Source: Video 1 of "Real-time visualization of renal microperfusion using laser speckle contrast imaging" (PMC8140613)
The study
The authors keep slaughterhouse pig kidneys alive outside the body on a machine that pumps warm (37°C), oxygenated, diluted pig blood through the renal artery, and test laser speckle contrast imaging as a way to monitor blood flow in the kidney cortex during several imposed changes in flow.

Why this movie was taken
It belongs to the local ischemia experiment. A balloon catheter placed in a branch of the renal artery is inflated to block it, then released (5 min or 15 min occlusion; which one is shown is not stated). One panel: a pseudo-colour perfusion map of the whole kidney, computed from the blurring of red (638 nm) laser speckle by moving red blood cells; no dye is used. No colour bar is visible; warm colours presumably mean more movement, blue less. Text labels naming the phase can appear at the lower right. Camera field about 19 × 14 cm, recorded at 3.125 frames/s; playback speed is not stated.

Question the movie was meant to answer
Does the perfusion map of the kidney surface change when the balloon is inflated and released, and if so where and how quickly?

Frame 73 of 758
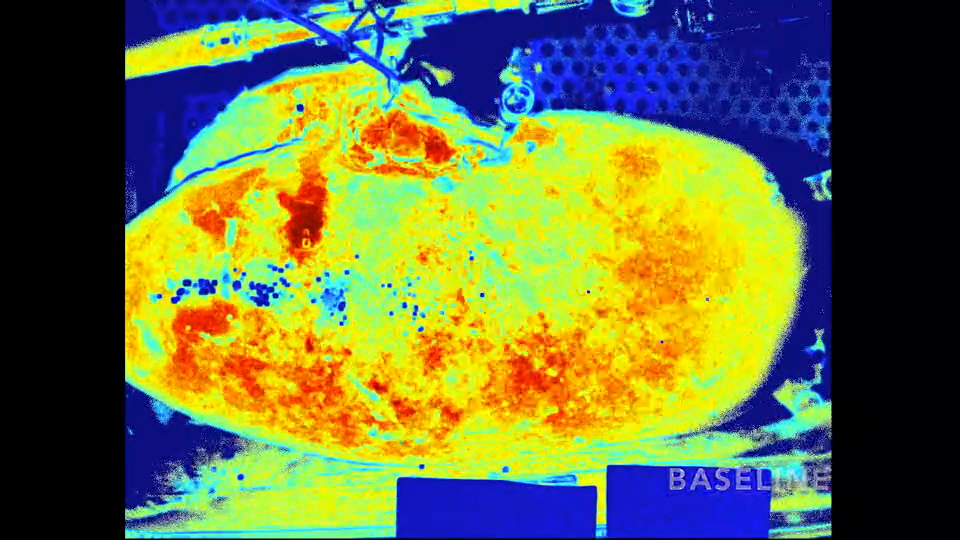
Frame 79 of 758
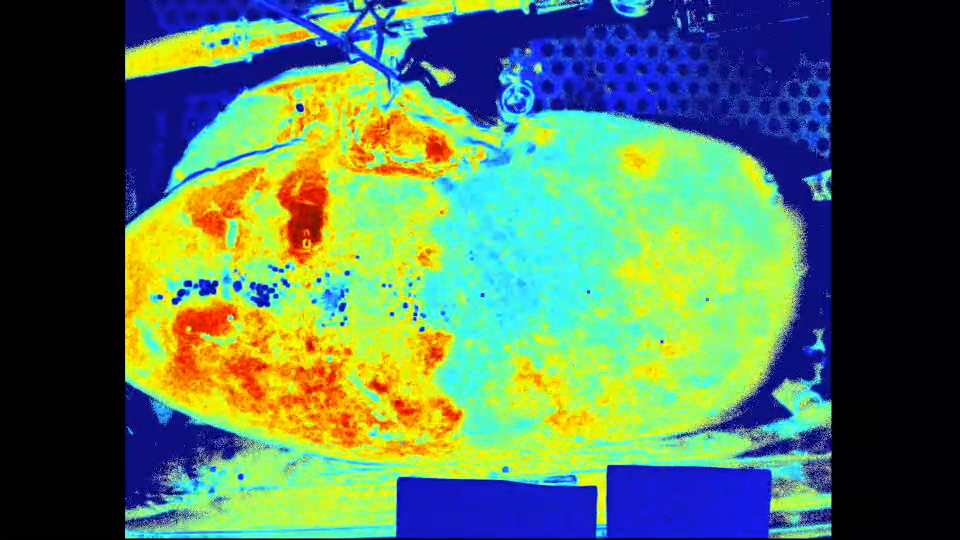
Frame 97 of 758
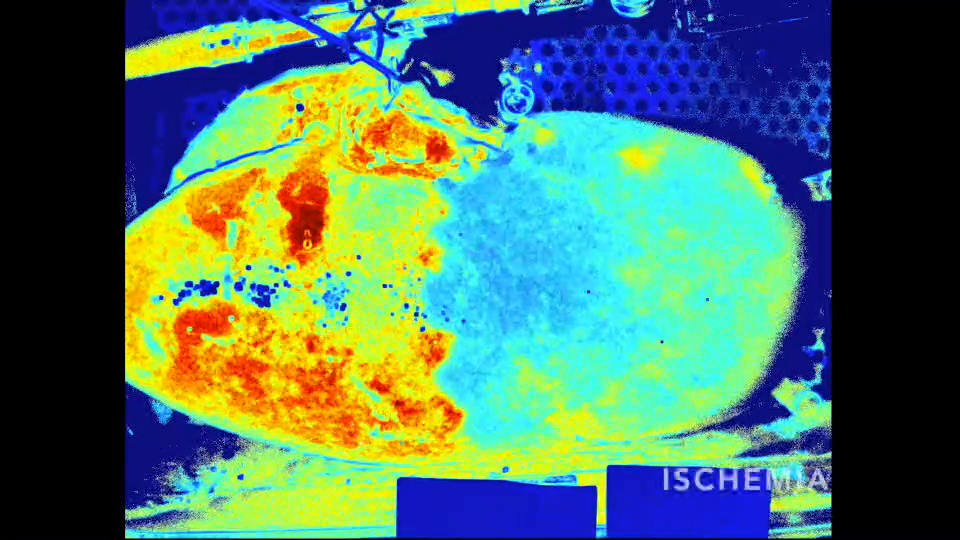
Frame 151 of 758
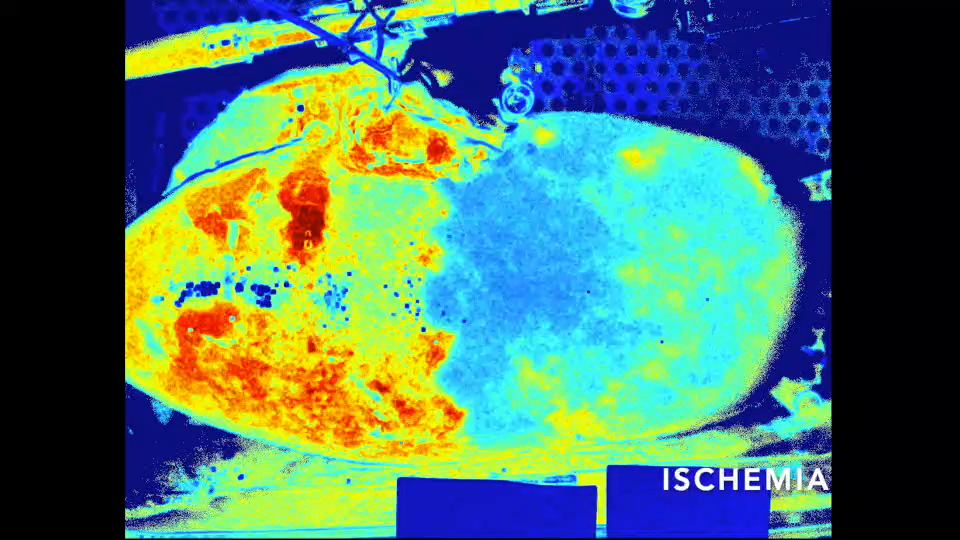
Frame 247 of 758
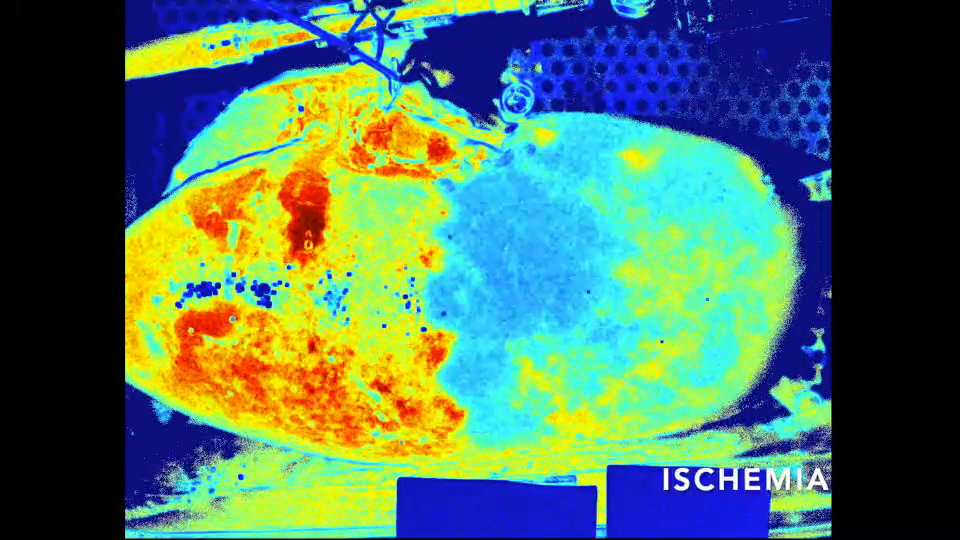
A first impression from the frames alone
The core fails first, recovers last, then overshoots most. Seen: at 73 the core has already lost signal while convex and polar patches are still strong. At 455 those patches have risen and the core still lags. By 457 the core is among the strongest cortex, above its own baseline. The partly perfused patterns at 79 and 455 look alike, although one is falling and the other rising. Established: vessels can close below a critical pressure, and reactive hyperemia generally grows with oxygen debt. Inference: the core may have a higher closing pressure or longer supply path, so it drops out and reopens at a higher branch pressure, then shows the largest dilation. Alternatively, it simply started lower, and a video cut lies between 455 and 457.

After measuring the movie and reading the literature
Kidney core's big rebound largely tracks local responsiveness
When one branch of a pig kidney's artery is blocked and reopened, the centre of the blocked area fades about a second early and rebounds most on the map, but it does not clearly recover last, and much of its larger rebound follows a local responsiveness already visible before the blockage.

A balloon shuts off about half of the visible kidney for five minutes. The first reader saw the centre of that area fail first, recover last and rebound most. The decisive tests, raw speckle calibration and branch pressure, cannot be run here, so cause is inferred; this is one episode in one kidney, plus one in a second.

Failing first is seen but slight: 305 of 333 core blocks pass half-loss before the right-hand median, by about 1.3 s. Recovering last is not established. Half-rise is later in 258 of 333 core blocks, but by only 0.25 s, below the 1.6 s between available frames; at 90% of own peak core and right are equal. At frame 457 the core is at 136% of baseline and the convex patch at 88%. The blue core at 455 mostly reflects a deeper trough. The first rise frames also contain a change shared with immobile objects.

Overshooting most is seen: 314 of 333 core blocks exceed the right-hand median, 25 against 4 units on average. Artery flow overshoots too, and never-occluded cortex, which is responsive, does not (0.3 units, 277 blocks). So the rebound is a real response to occlusion.

Its regional pattern is another matter. Before any occlusion, small fluctuations are already 3.4 times larger in the core than on the right; afterwards 3.1 times, with a rank correlation to overshoot of 0.85. A flicker that also moves immobile objects gives a similar map. Responsiveness explains more of the overshoot ranking than ischaemic depth does, 72% against 54%. In the second kidney three of three zones keep the same order. A compressive response would also make less responsive cortex seem to fall later and rise slightly earlier, as seen. Nonlinearity of single-exposure speckle is established; that optics cause this map is inference.

Several results limit this. The overshoot ratio, 5.9, exceeds the responsiveness ratio. Right-hand overshoot is below prediction in 200 to 304 of 364 blocks, and the correlation drops to 0.42 in the last window after removing static-object signals. Overshoot relative to flicker declines toward the pole. Responsiveness survives that removal, so it may be partly vascular. Depth keeps a partial correlation of 0.42, so residual supply may contribute.

A higher closing pressure is not supported, though not excluded. The source paper, all eight figures viewed, reports one region without regional comparison; searches found no match. The pattern is best treated as largely a responsiveness effect and a caution for mapping hyperaemia from colour movies.

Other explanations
1. Residual or collateral supply in patches reduces oxygen debt and hyperaemia (15% main cause, ~40% contributor). For: residual fraction 0.22 vs 0.05, residual vs overshoot rho -0.51, and -0.38 to -0.73 in 4 of 4 baseline bands; depth keeps partial r 0.42. Against: pole trough 109 is at its gas-block level 114, yet it overshoots little; gain predicts better. True zero flow unknown.

2. Real vascular responsiveness: a subsegment with more vasodilator reserve or faster transit (15%). For: fluctuation gain survives regression of bench and perirenal signals; gas rise vs balloon overshoot rho 0.88. Against: the flicker shared with immobile objects has a similar map. Needs simultaneous branch flow or raw-contrast calibration; cannot be run.

3. Higher closing pressure or longer path in the core (5%). For: half-rise is later in 258 of 333 (or 312 of 333) core blocks. Against: by 0.3-0.5 frame only, unresolved by the sampling, predicted by a concave response, and absent at 90% of own peak. Not excluded; branch pressure was not measured.

4. Simply started lower: rejected for loss and overshoot by 2 matched-baseline pairs; explains most of the blue look at 455.

5. Handling vibration: contaminates 451-453 and 709-715; not the sustained overshoot (bench +3.6, perfused cortex -0.3 at 459-467).

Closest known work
Nearest: PMC8140613 (opened, source): same overshoot, one region; no within-territory comparison.

PMC9755276 (opened passages): ex vivo pig kidney local ischaemia, LSPU = 1/K, motion raises apparent perfusion; no regional gain or overshoot map in the passages read.

PMC4640282 (opened passages): speckle contrast is nonlinear with flow, depends on exposure, loses range with static scattering; brain review.

PMC7790538 (opened passages): normalising skin hyperaemia to biological zero; not regional, not kidney.

PMC4162534 (not opened): pixelwise rat kidney dynamics, no balloon.

Six searches found no fail-first/overshoot-most report. What is left as new is modest: the observation, in two balloon movies, that pre-occlusion responsiveness maps the overshoot.

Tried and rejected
Colour saturation; lower start; cut at 455/457 (not demonstrated); vibration as the sustained overshoot. Gas-block floor did not equalise overshoot: overshoot/full 0.31 vs 0.05. Corrected after recheck: my first version said the core showed no rise lag and was not first in the gas movie; block counts show a small, unresolved rise lag and a slight gas lead (237 of 333). Could not run: raw speckle contrast, per-pixel calibration, branch pressure. Neighbouring blocks are not independent, so counts describe extent, not significance; SD002 is assumed to share the colour scale.

